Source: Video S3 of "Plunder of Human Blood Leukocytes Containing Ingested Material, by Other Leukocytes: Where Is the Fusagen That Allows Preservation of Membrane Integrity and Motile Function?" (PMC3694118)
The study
The authors feed zymosan particles (yeast-derived, long used as stand-ins for bacteria) to live human blood leukocytes, add further leukocytes from the same donor, and film the cells in sealed slide preparations by time-lapse phase-contrast videomicroscopy.

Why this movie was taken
It is from the experiments in which both the loaded cells and the cells added afterwards are monocytes. Monocytes were incubated with zymosan in 100% autologous plasma for 2 h, washed, and autologous monocytes were added; the substrate is plastic. Single phase-contrast panel, no fluorescent marker, 40x objective, stage at 33°C. Zymosan appears as round 3–4 µm particles with punctate black centres. The printed clock runs from 15h:32m:53s to 16h:07m:06s, about 34 min; the file repeats images, so distinct frames are about 5 s apart on average. The paper gives playback as about 15x real time. No scale bar.

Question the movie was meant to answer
How do a zymosan-loaded monocyte and the monocytes around it behave over time, and what becomes of the cells and the particles?

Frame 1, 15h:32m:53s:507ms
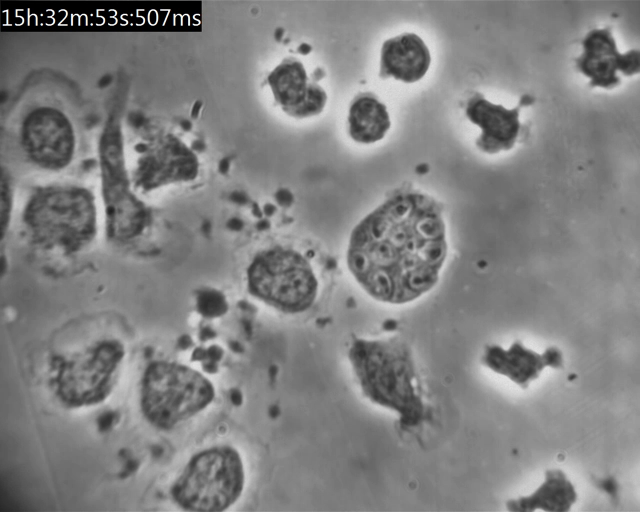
The system is a set of living human monocytes on plastic, one of them heavily loaded with zymosan. Monocytes recognise yeast wall β-glucan through dectin-1 and CR3, and plasma coats the particles with complement fragments and antibody that engage further receptors. Actin then drives membrane around each particle, sealing it in a phagosome that normally matures by fusing with lysosomes. None of these molecules is labelled here.

The loaded monocyte, near the centre, has already finished much of its eating: it holds roughly a dozen particles with dark centres, many in clear-rimmed compartments that look like phagosomes. They fill its cytoplasm and hide its nucleus. Its outline is rounded and continuous with little spread lamella, so it seems intact but poorly polarised.

Its neighbours contain few or no obvious particles. Several are flattened, with thin lamellae around a granular body, and one is drawn out into a long process; others are compact and bright-edged, so probably less spread, and some are irregular as if crawling. The small dark bodies between cells are probably platelets.

No cell clearly grips the loaded one yet. The experiment asks whether it keeps its cargo, and whether the neighbours ignore it, approach it, or take up the cell or its particles. One frame cannot show movement.

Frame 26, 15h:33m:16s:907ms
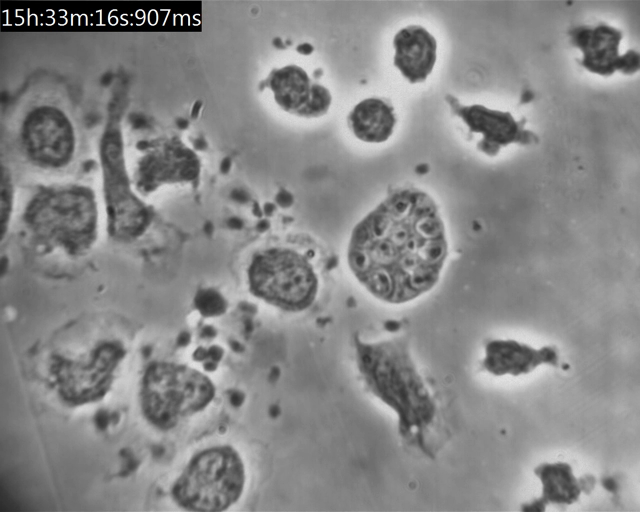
The unloaded monocytes are actively reshaping their edges, while the loaded monocyte stays put and keeps its cargo. In 23 seconds the compact, irregular cell above and beside it goes from blocky to spindle-shaped: a thin process lengthens steadily from one end by roughly a particle's width, a smaller one works at the other end, and a rounded lobe persists on its flank. The monocyte just below stretches its far end away from the loaded cell. Extension at this speed probably reflects actin polymerisation pushing membrane out, with myosin contraction narrowing the body; the lobe could be a pressure-driven bleb. This supports the earlier impression that these cells are motile, but neither extension points at the loaded cell, so it looks like probing rather than chemotaxis.

The zymosan particles hold their relative positions, and the loaded cell's outline stays intact apart from small edge projections, with no release or transfer. The free speck beside it shifts without any cell touching it, probably by diffusion or flow.

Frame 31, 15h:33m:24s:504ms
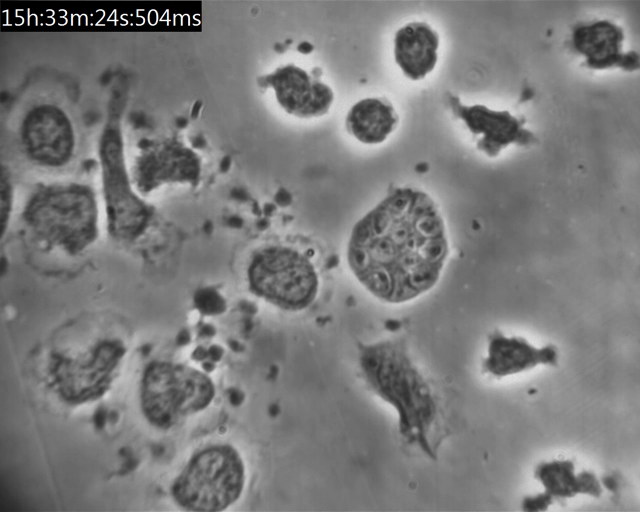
The added monocytes keep remodelling their surfaces over these 8 seconds, but none moves onto the loaded monocyte. The clearest change is in the compact cell beyond the elongated monocyte, on the side away from the flattened cells. Its body widens from an oblong into a rough triangle with short spikes at the corners, while its opposite end stays a narrow knob. This looks like front–rear polarity, probably with actin-driven protrusion at the broad end and myosin-held contraction at the knob. The broad end roughly faces the loaded cell's side, but its edge has not advanced, so I would not call it chemotaxis yet.

The spindle-shaped monocyte's long process has stopped lengthening. Its flank lobe persists and looks ragged, which makes a pseudopod at least as likely as the bleb suggested earlier.

The loaded monocyte still holds its particles in the same arrangement behind an unbroken outline, so there is no sign of rupture, release or transfer.

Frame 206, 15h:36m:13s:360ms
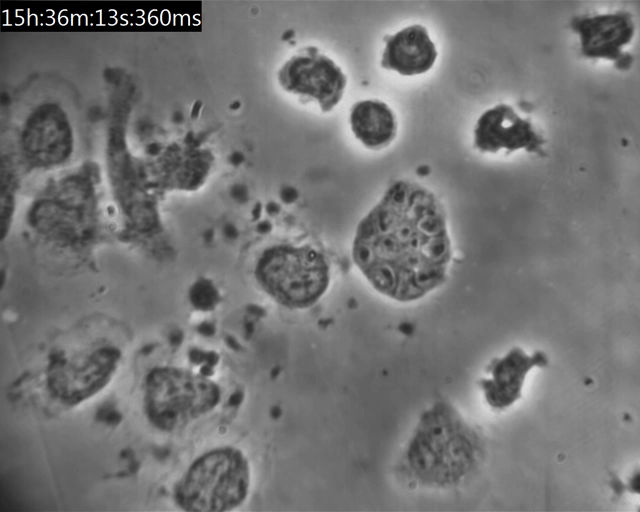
The unloaded monocytes now show real locomotion, and the most mobile one moves away from the loaded cell. The monocyte just below it spreads a broad front at its far end while its rear thins into a tail pointing back at the loaded cell; the tail then shortens quickly in the last minute, leaving a compact, flattened triangle. This is a crawling cycle, probably actin-driven spreading followed by myosin-powered release of rear adhesions.

The spindle-shaped monocyte withdraws its long process and curls around a bright gap. This could be a fold or a ruffle trapping fluid; no particle is visible inside. The knobbed monocyte keeps its knob but swings its broad end farther from the loaded cell, weakening any case for chemotaxis.

The loaded monocyte is not wholly inert: one pole narrows and particles there shift slightly, probably through weak cortical contraction. Its cargo remains inside. The flattened neighbour's body edges slightly closer, without clear contact.

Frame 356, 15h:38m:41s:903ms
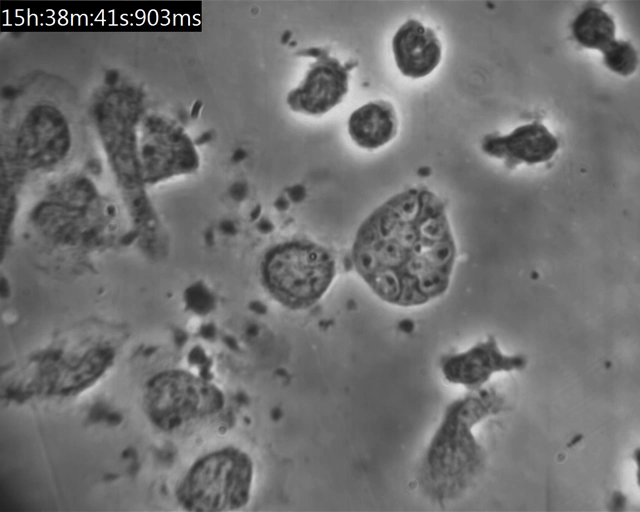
The monocyte just below the loaded cell reverses polarity, so the earlier movement away from its neighbour was not sustained. Its former tail end re-extends as a narrow tip, then fans into a thin, frilled lamella, while its broad opposite side draws in. This is probably actin protrusion restarting at the old rear. The knobbed monocyte meanwhile throws out several short-lived processes, keeps one front and pulls its body forward; the knob trails behind like a uropod. The two cells now nearly touch, so local contact cues could be guiding them as easily as anything from the loaded cell.

The spindle-shaped monocyte loses its bright gap within about 50 seconds, favouring a transient fold or ruffle over a captured particle.

The loaded monocyte loses its narrow pole and becomes a rounded triangle, its particles shifting slightly but all apparently retained. Its flattened neighbour rounds up and edges closer, with a small, probably platelet, body between them. Direct membrane contact remains unproven.

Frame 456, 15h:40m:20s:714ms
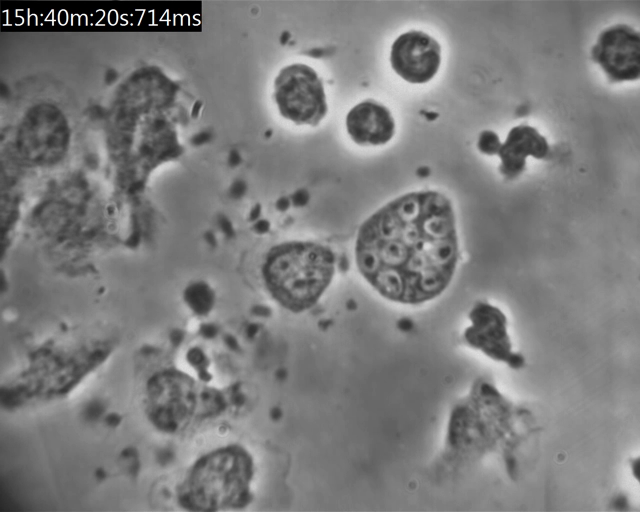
The knobbed monocyte now turns its front toward the loaded cell, pivoting about its knob. It pushes out competing lobes, draws most back and settles on one front within about 100 seconds while the knob barely moves, as if anchored. This probably reflects competition between protrusions. The turn revives chemotaxis as a possibility, but it also takes the cell off its crowded neighbour, so contact repulsion could explain it.

That neighbour broadens into a frilled sheet. Its curved lamella encloses a bright notch, which then shrinks and closes, as if protruding edges met over bare substrate.

Farther off, a dumbbell-shaped body draws one lobe into the other, suggesting a single constricted monocyte, and a ragged one rounds up, probably losing adhesion. The elongated monocyte broadens against the compact one beside it, but a pale arc still marks their border, so they overlap rather than fuse.

The loaded monocyte becomes smoother and slightly rounder, its phagosomes better outlined. Its cargo stays inside. From about 15h:40m:03s a faint strand runs from the flattened neighbour's lamella to its flank, probably the first bridge between the pair, although it could be a folded edge of lamella lying close by.

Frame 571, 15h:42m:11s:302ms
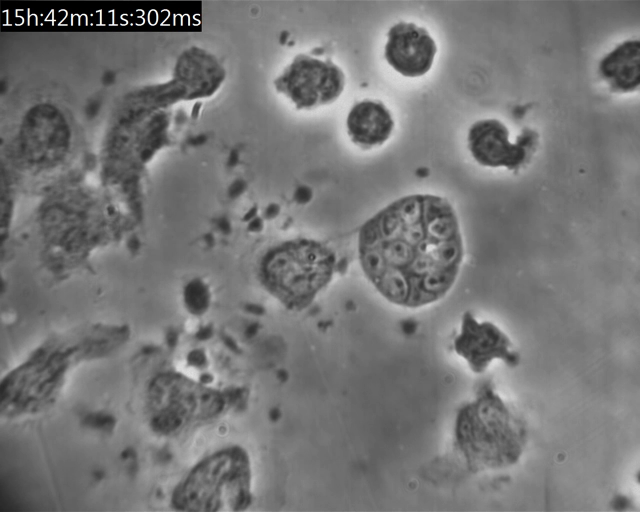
The flattened monocyte at the edge of the crowded group polarises strongly. It pushes a stout arm past a small free body without engulfing it; the arm's tip swells into a lobe while its middle thins into a neck and its opposite end narrows. Most of this takes about 75 seconds, probably as actin protrusion drives the tip and cortical contraction pushes cytoplasm into it. The compact monocyte it overlaps stays along its flank as a dark margin while the pale arc between them fades, so two cells probably share this outline. A gap opens for a time toward the granular monocyte on its other side.

The knobbed monocyte does not sustain its turn: it rounds, then sprouts several competing spikes, weakening the case for chemotaxis. Its frilled neighbour withdraws its sheet into a compact oval. The spindle-shaped monocyte shifts its bulk into one lobe and curls around a bright notch again.

The strand between the loaded monocyte and its flattened neighbour persists as the loaded cell's near edge draws back slightly. It could be a retraction fibre or the edge of a thin lamella, suggesting contact but not uptake. The cargo shifts slightly but stays inside.

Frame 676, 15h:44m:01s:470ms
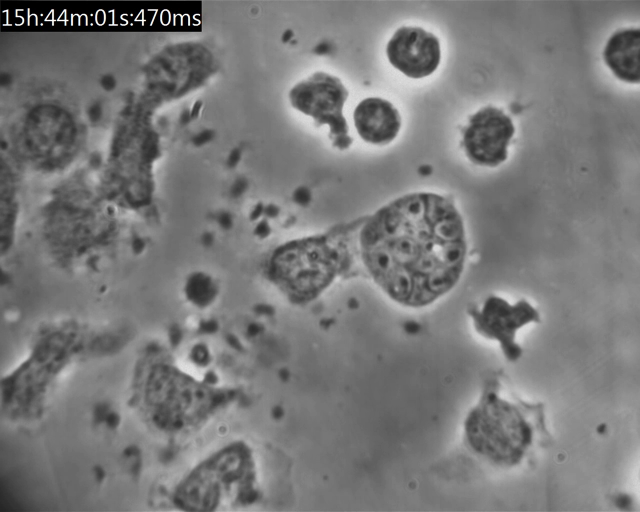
The flattened neighbour is now committing membrane to the loaded monocyte, making contact much more likely. The faint strand between them becomes the edge of a continuous thin sheet over about 90 seconds. The neighbour's near side tapers into the sheet, granular cytoplasm follows, and the platelet-like body between them becomes hard to separate from it. That gradual filling favours an actin-driven lamella over retraction fibres alone. The sheet reaches only one flank, so this is contact, not engulfment, and a contribution from the loaded cell's own membrane cannot be excluded.

The loaded cell puts out a small, persistent projection on its opposite side, perhaps a bleb, but keeps its outline and cargo.

The other monocytes show no shared direction. The spindle-shaped one draws its curled lobe in and rounds up; the ragged one abruptly extends a knobbed process in the last 20 seconds; the knobbed cell cycles through lobes, edging away from its frilled neighbour. In the polarised flattened body, the far lobe enlarges as the opposite tail shortens. Cytoplasm moving forward would explain this, but the overlapped monocyte along its flank may contribute to the change.

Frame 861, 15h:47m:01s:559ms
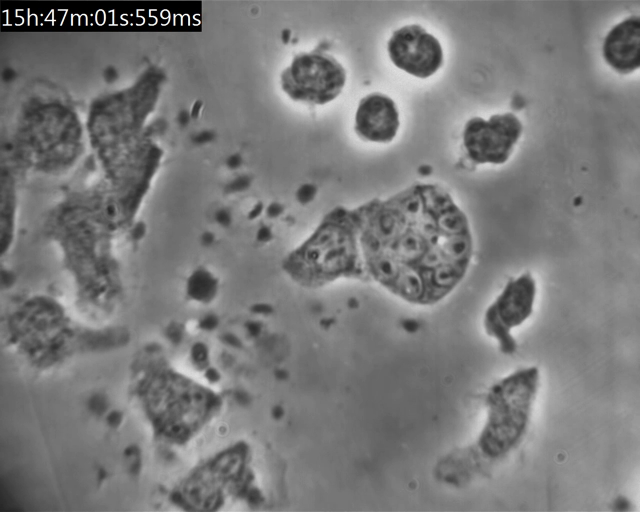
The flattened neighbour now brings its body up against the loaded monocyte. It moves granular cytoplasm into the thin sheet, probably by actin-driven spreading and contraction of its opposite end, which tapers to a point. The pale gap narrows gradually to a fine seam, and the loaded cell's near side broadens and becomes angular along it. This supports close contact, but the seam argues against fusion, and no membrane visibly surrounds the loaded cell. Its cargo shifts slightly without obvious transfer, and its small projection on the opposite side disappears, consistent with a retracted bleb.

Elsewhere, movement remains uncoordinated. The polarised flattened body shows a line from about 15h:45m:30s between its lobe, which narrows to a spiky tip, and its broadening base. Two overlapped monocytes sliding past each other would explain this better than one cell reversing, although their edges cannot be followed throughout. The granular cell beneath it extends a broad arm away from it. The ragged monocyte withdraws its process and rounds up, while the frilled one elongates into a crescent and the knobbed one narrows, keeping its knob.

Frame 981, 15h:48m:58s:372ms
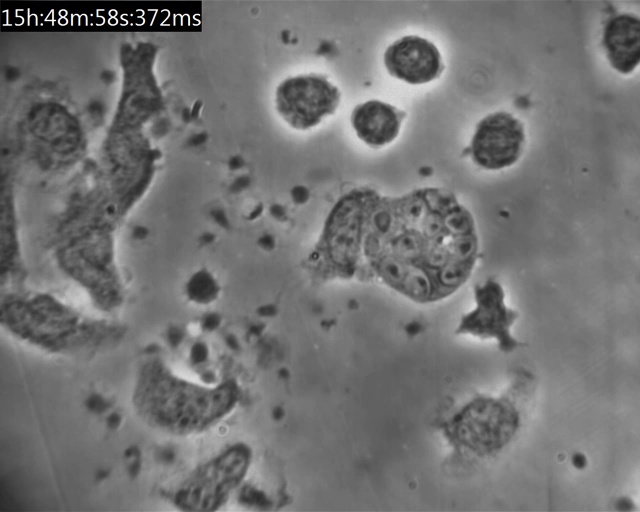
The flattened neighbour completes its approach and presses itself broadly against the loaded monocyte. Its pointed rear retracts over about a minute, while its body broadens and its nucleus-like region aligns along the contact. A tiny ring-like body stays nearly fixed as the cell's rear slides past it, confirming translocation rather than simple stretching. Probably actin-driven spreading along the contact, adhesion to the loaded cell and myosin-powered rear release act together. The seam becomes less bright and the two outlines almost merge, but a border remains, so this is tight apposition, not demonstrated fusion or engulfment. Particles lie close to that border, yet none is seen crossing it.

The knobbed monocyte swings a front very near the loaded cell's opposite flank, then pulls back and sprouts spikes. This renews the possibility of attraction, but contact is not sustained. The frilled monocyte rounds up, withdrawing its tail as it extends lamella elsewhere. Another flattened cell curves around small, probably platelet, bodies without visibly engulfing them.

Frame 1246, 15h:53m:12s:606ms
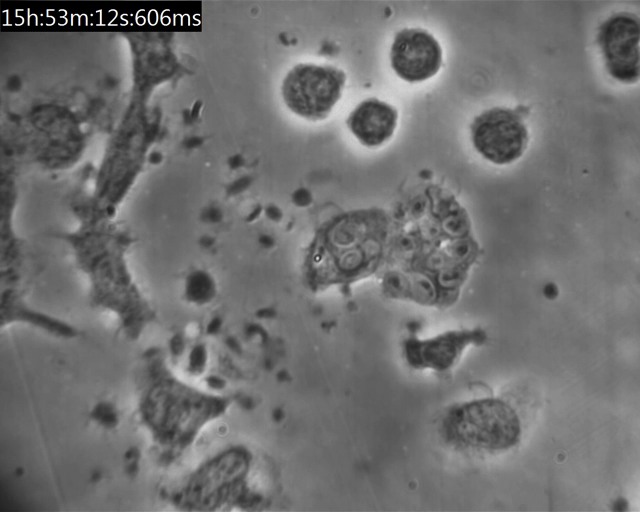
The flattened neighbour takes two zymosan particles from the loaded monocyte, the first convincing transfer. Both had lain at the loaded cell's near side since early in the movie, one darker-centred and one paler. They stay still while the border moves: from about 15h:49m:22s a pale line forms on their far side, and for about 20 seconds part of the old seam is still visible on their near side. By 15h:50m:34s the new line reaches the cell margin and the old seam has gone. From about 15h:51m:40s both particles are carried roughly a compartment's width into the neighbour, whose nuclear contour bends around them. A third pale body beside them bulges from that contour, so it is probably a nuclear lobe. The junction indents.

Borders on both sides of stationary particles fit a cargo-bearing piece of the loaded cell being cut off and taken in, and make release into the cleft less likely. Overlapping lamellae or brief cytoplasmic continuity cannot be excluded. Macrophages are known to acquire bacteria with donor cytosol from living cells (PMC4786427). Most cargo stays in the loaded cell, whose margin becomes scalloped with fine fibres, probably as it retracts.

The knobbed monocyte touches the loaded cell's lower flank for about a minute, then crawls away without visible cargo.

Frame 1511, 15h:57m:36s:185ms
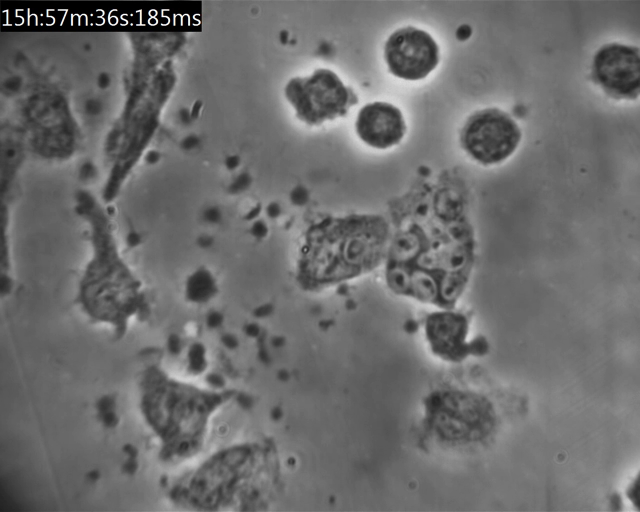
The monocyte pair re-establishes a distinct border, and the flattened neighbour keeps the zymosan it took. The darker-centred particle moves toward the junction and then inward again, ending as one clear-rimmed compartment beside the nucleus. The paler one rests against the nucleus near the neighbour's side margin, away from the junction, until it blurs at about 15h:57m:10s; loss of focus is therefore likelier than return. The third pale body merges into a clear region with dark strands, which supports a nuclear lobe rather than a particle. The border favours separate cells over lasting fusion.

The neighbour squares off and frills its outer edge; the tiny ring-like body now shifts outward with it, so it is probably stuck to the cell. The loaded monocyte flattens, spreading a thin lamella at one end and narrowing at the other, and still holds most of its cargo in clear phagosomes.

The knobbed monocyte rounds up and advances to that narrow pole, touching or nearly touching it at the end. This renewed approach keeps attraction possible. Far off, two flattened monocytes that had been joined end to end separate as one retracts into a tailed cell, arguing against fusion there.

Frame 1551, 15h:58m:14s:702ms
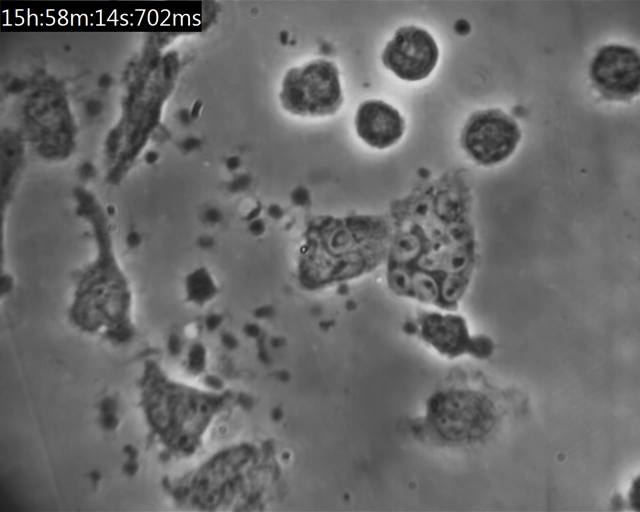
The flattened neighbour carries its darker-centred zymosan particle deeper into its cytoplasm, strengthening the case for real uptake. The clear-rimmed compartment moves away from the junction at a steady pace, by about two-thirds of its width in 38 seconds, while the cell's outer edge barely moves. For a 3–4 µm particle that is a few micrometres per minute. In macrophages, 3 µm phagosomes travel persistently toward the nucleus at about 2 µm per minute, largely by dynein (PMC5719076), but cytoplasmic flow or nuclear repositioning could also do this. The curved contour beside it encloses a clear region with dark strands, so it is probably the nuclear edge. A dimmer rounded body reappears on the junction side of the particle near the end, close to where the paler one had blurred. The loaded monocyte keeps its remaining phagosomes in place, with no new transfer.

The knobbed monocyte does not press its approach: it stretches sideways past the loaded cell's narrow pole, its leading end reaching a small, probably platelet, body while the knob trails opposite. Proximity to the loaded cell is again not leading to uptake. The ragged monocyte draws in its projections and rounds up, and the long flattened one withdraws its tip slightly while a small lamella emerges on its flank.

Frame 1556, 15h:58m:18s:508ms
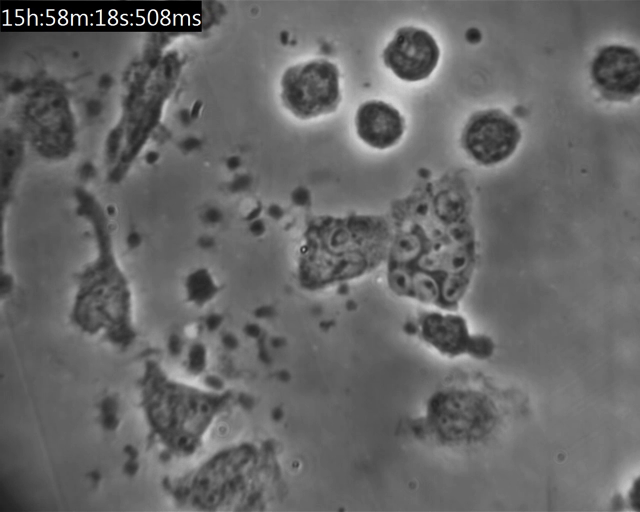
The monocyte pair keeps its arrangement over these 4 seconds, but the flattened neighbour goes on carrying its zymosan particle inward. The compartment advances by only a small fraction of its width, which matches its pace over the previous 38 seconds, so there is no sign that transport has paused. The nuclear contour beside it persists. The loaded monocyte holds its particles in place, and the knobbed cell stays at its narrow pole without taking any.

The ragged monocyte remodels fastest: its lobed outline fills in and becomes more angular, with a thin pale fringe, probably through cortical actin turnover in a weakly attached cell. The tailed monocyte slightly extends its body at the end opposite its tail.

Most bodies between the cells, the loaded monocyte and its cargo shift together by the same very small amount. The whole specimen has therefore moved slightly, and this should not be read as fluid flow or as attraction to any cell.

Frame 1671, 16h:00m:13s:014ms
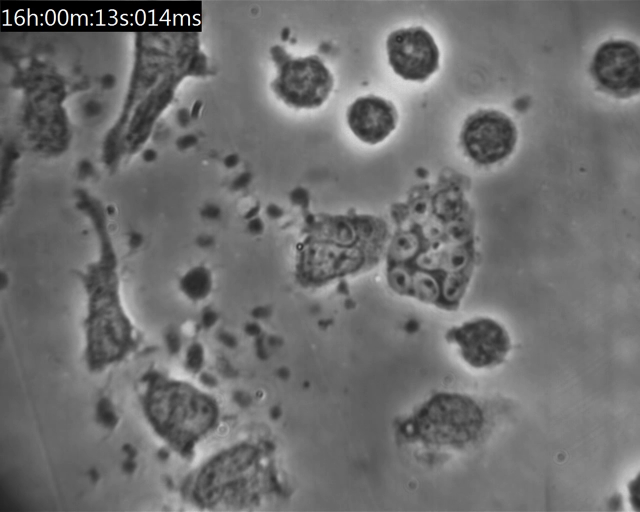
The knobbed monocyte reverses its polarity by moving its contents into its own knob. Over about 75 seconds the old body shrinks while the knob swells, passing through an even dumbbell; the remnant then shortens into a small tail. Cortical contraction at the former body probably squeezes cytoplasm through the neck. I would therefore correct my uropod reading: the knob is not a fixed rear. The cell ends rounded and clear of the loaded monocyte's narrow pole, with no visible cargo, which again weakens the case for sustained attraction.

The flattened neighbour reverses the movement of its darker-centred zymosan particle. It carries the particle to the far side of the cell by about 15h:59m:06s, then back toward the junction, covering nearly half its width in 12 seconds from 15h:59m:36s. The dimmer compartment stays visible on the junction side throughout, so these are two separate structures. Back-and-forth motor transport or cytoplasmic flow around the nucleus could explain the return. The loaded monocyte draws in its thin lamella, leaving a lobed edge around its retained cargo.

Elsewhere, the long flattened monocyte spreads a broad sheet with a pointed corner, the tailed one stretches its body away from its anchored tail, and the ragged one sprouts small knobs, keeping one as a process.

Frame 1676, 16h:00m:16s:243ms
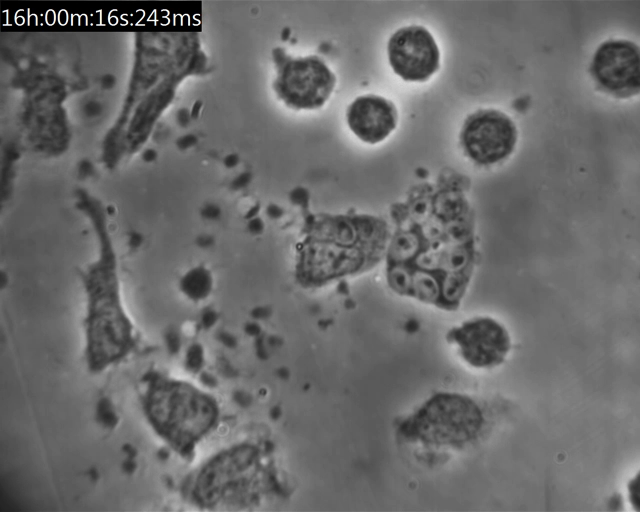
The monocyte pair does not visibly change over these 3 seconds, so its arrangement is stable on this timescale. The flattened neighbour still holds its clear-rimmed, dark-centred zymosan particle, with the second rounded compartment beside it on the side toward the junction. Neither moves and both remain visible together, which again shows two separate structures. The second is faint, so reading it as the paler transferred particle rests on its history rather than on its present appearance. The dark-centred one lies against the curved contour of what is probably the nucleus, which may limit how far it can travel inward.

The loaded monocyte keeps the rest of its cargo in place, and a pale border still separates the two cells. The knobbed monocyte stays rounded with its short tail, clear of the pair, so its reversal has paused for now. The ragged monocyte's edge shifts only slightly, too little to count as a new protrusion.

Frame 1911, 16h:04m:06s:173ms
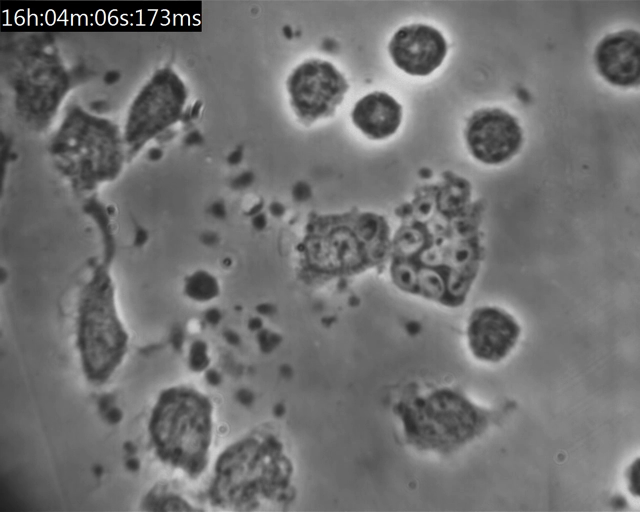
The long flattened monocyte resolves into two cells, as its overlapped outline suggested. Its broad sheet advances toward the tailed monocyte, then within about 40 seconds separates into a granular, spread cell and a compact wedge. They were probably overlapping monocytes sliding apart: the earlier dark band along their length fits an overlapped edge, and no division is evident. The granular cell ends against the tailed monocyte's anchored tail.

The flattened neighbour narrows its junction with the loaded monocyte to a short waist, probably by cortical contraction, while its outer margin stays frilled. Its two compartments move with it: the dark-centred particle shifts to the corner beside the waist, and the paler one slides past it into the waist by about 16h:02m:50s. Both stay on the neighbour's side of the border through the narrowing, which favours retained cargo over return. The nucleus becomes clearer behind them. The loaded monocyte keeps its other phagosomes, with no new transfer visible.

The knobbed monocyte absorbs its remnant tail and rounds up, staying clear of the pair. The frilled monocyte briefly extends lamella toward it, then withdraws and forms a thin process on another side.

